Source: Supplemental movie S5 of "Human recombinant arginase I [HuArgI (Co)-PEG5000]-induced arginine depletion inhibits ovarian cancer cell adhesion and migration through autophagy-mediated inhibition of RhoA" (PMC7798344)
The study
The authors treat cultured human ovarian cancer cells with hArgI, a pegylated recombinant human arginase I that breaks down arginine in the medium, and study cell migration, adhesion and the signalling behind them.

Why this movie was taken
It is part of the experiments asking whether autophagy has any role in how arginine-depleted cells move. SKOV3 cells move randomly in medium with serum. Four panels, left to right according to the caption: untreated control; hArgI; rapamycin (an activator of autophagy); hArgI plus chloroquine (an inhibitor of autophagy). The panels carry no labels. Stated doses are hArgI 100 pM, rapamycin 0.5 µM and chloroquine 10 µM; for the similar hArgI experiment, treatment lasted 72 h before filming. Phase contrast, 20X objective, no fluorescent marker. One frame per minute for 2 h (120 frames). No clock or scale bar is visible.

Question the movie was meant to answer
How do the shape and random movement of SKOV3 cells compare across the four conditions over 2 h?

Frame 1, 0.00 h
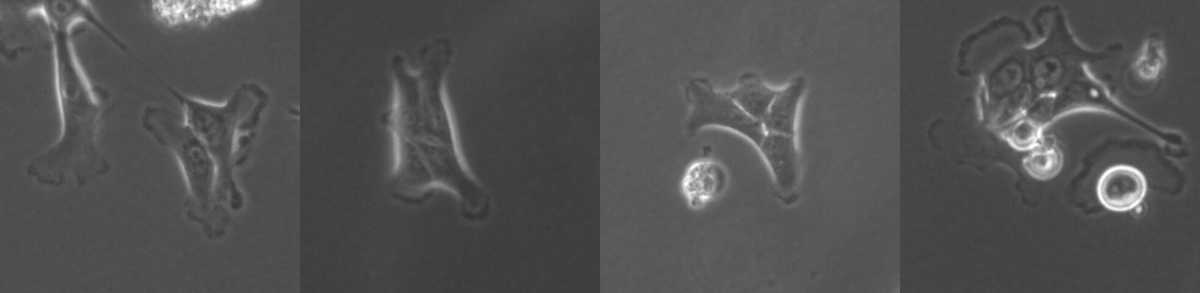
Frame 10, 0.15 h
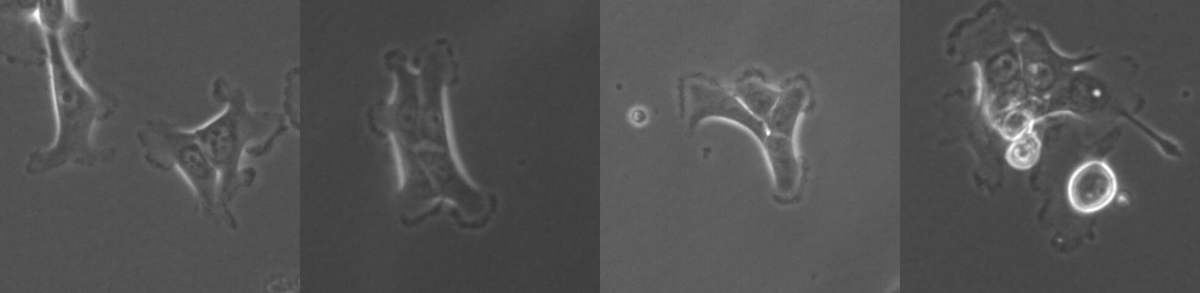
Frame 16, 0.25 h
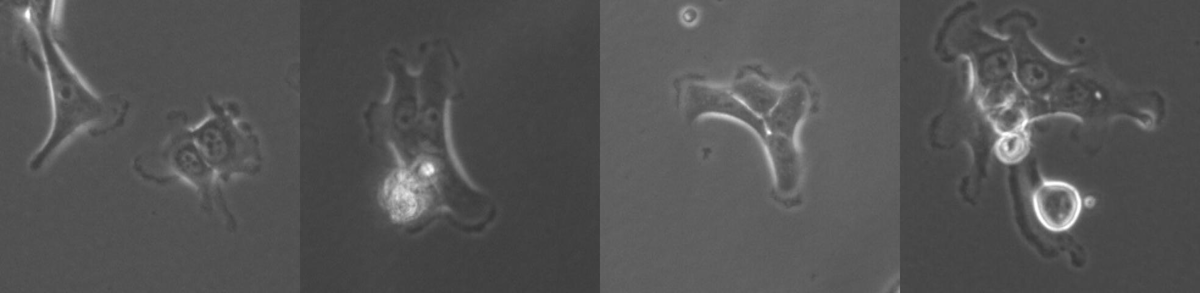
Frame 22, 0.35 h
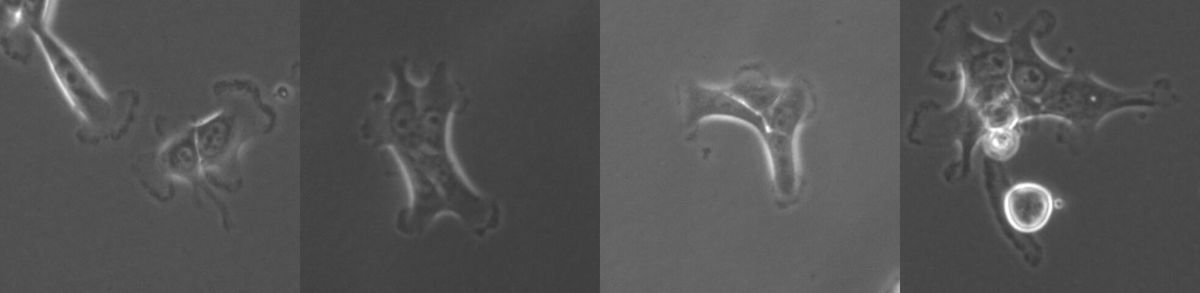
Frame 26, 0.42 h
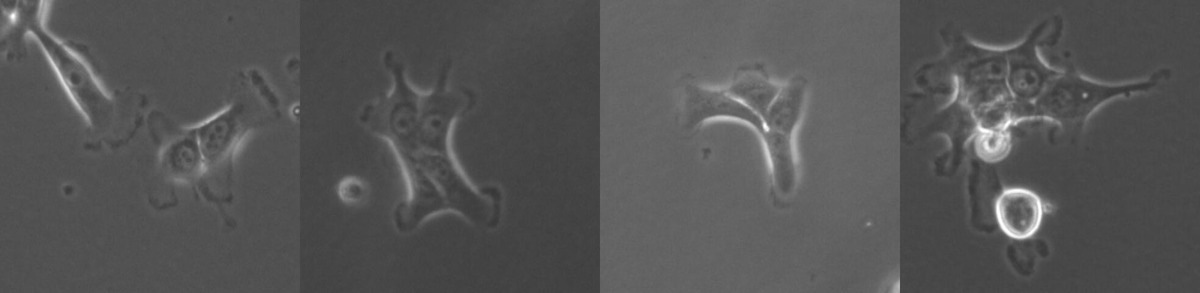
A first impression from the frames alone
The knob revolves around the body by well over half a turn, suggesting the cell body itself rotates. Seen: the knob starts at the lower outer side, reaches the outer side by about 0.25 h, the top by 0.86 h, the group-facing side by 1.43 h, and the lower group-facing side by 1.68-2.00 h. I saw no clear reversal in the sampled frames. From about 1.1 to 1.5 h, the darkest spot in the nuclear region also shifts from the top toward the knob side, so the interior may turn with the surface. Inference: the body may swivel on its lamella as polarity circulates, or cortical flow may sweep the knob to the current rear. The two differ in whether nucleus and cytoplasm rotate. The notes mention the knob only as a trailing mark.

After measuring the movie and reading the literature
A crawling cancer cell's body turns almost around
In one rounded, drug-treated ovarian cancer cell, a small surface knob travels about three quarters of the way around the body in two hours, and two marks inside the cell turn the same way by roughly similar amounts for as long as they can be followed, which suggests that the body turns and not only its surface.

This report rests on one cell. The decisive tests, a nuclear dye with several surface beads and a matched non-rotating control, cannot be run on this movie; the control I tried in movie S1 was uninformative because its nuclear spot sits too near the centre.

A rounded SKOV3 cell in the hArgI plus chloroquine panel glides down and left, reverses, and later climbs to the upper right, carrying a small refractile knob. In every-frame views the knob is continuous and stays at the edge of the body. About the body centre it moves counterclockwise by +283 deg, or about +268 before a late shape change, with one small backslip near frames 16-21. The first reader's "well over half a turn" is right.

Does the interior turn too? Two landmarks can be followed. From single starting points with no later seeds, a bright spot turned forward in 33 of 33 tracking runs (median +99 deg against +120 for the knob, frames 6-52) and a nucleolus-like spot in 42 of 42 (median +96 against +120, frames 41-93). These are repeat trackings of the same two marks, not separate samples. In derotated images both keep roughly the same place relative to the knob. Against a rigid turn, the marks lag by 20-25 deg, and pattern matching barely beats no rotation. An interior correlation measure was dropped as unreliable.

Surface flow alone fits poorly, since the interior marks move and the knob is on the leading side in frames 41-53. Rolling is unlikely because the knob never crosses the body. A coherent turn about the vertical axis is the best reading, about 70%, with a faster surface over a slower interior not excluded. Some of it is ordinary steering: heading and knob turn equally in frames 5-29. But heading swings +139 deg in frames 33-45 while the knob moves +27, then -62 in frames 45-77 while the knob moves +71. Heading is poorly defined during the slow part.

None of five other movies gives a clear repeat; one rounded cell in S6 has a bright spot that shifts partly in the same direction. Cause, force and any role of arginase, chloroquine or autophagy are untested.

The source paper uses the movie for migration distance and speed only. The nearest opened paper, PMC12387757, already shows nucleus, cytoplasm and dorsal beads rotating in isolated non-migrating Caco-2 cells; keratocytes roll while crawling. What remains new is turning during migration and through a reversal, in one cell: a new case of a known kind.

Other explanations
1. Surface flow carries only the knob to the current rear: about 12%. For: knob is behind (128-172 deg from heading) in frames 1-30. Against: in frames 41-53 it is on the leading side (34, 23, 16, 358 deg), and 2 of 2 interior marks turn too. Surface and interior both moving, with the surface somewhat faster, is not excluded.
2. Nucleus turns by its own drive and the knob's agreement is chance: about 10%. Against: same sense and similar size over some 90 min; only two landmarks.
3. Rolling about a horizontal axis, as in keratocytes: about 4%. Against: knob stays at the rim; it overlaps the outline only when the cell flattens.
4. Optical or tracking effect: about 4% for sense of rotation, more for exact amounts. The knob starts out of focus and sits slightly off the body in frames 14-26, so it may be tethered debris or a bleb.

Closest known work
PMC12387757 (opened, passages), nearest: isolated Caco-2 carcinoma cells; nucleus and cytoplasm rotate together and microbeads on the dorsal membrane also rotate; about 50 deg/h, clockwise from above, driven by dorsal actomyosin. Same: nucleus, cytoplasm and surface marker turn together in an isolated carcinoma cell. Differs: those cells are spread and non-migrating (migrating ones excluded) and many were measured; here one rounded migrating SKOV3 cell, about 140 deg/h, counterclockwise on screen (optical mirroring unknown). Left as new: rotation during migration, including through a reversal of travel, in one cell.
PMC12582641 (opened, passages): review of keratocyte cell-body rotation during crawling; same in showing body rotation during crawling, differs in being wheel-like.
PMC6050267 (abstract only): keratocyte stress fibres rotate as a wheel; same difference.
Other searches found no closer match.

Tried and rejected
Summed polar correlation as a rotation meter: passes synthetic and still-cell tests, but gives +105 to +141 deg in an S1 cell that looks unrotated; dropped. Knob-frame against lab-frame matching: right sign, but hardly better than no rotation. S1 panel 2 as a negative control for blind tracking: uninformative, spot too near the centre. S6 panel 5 as a repeat: partial and unsteady. Automatic segmentation failed in frames 69 and 71-84; manual centres used for 69-85. Knob always swept to the rear: rejected, it leads in frames 41-53.

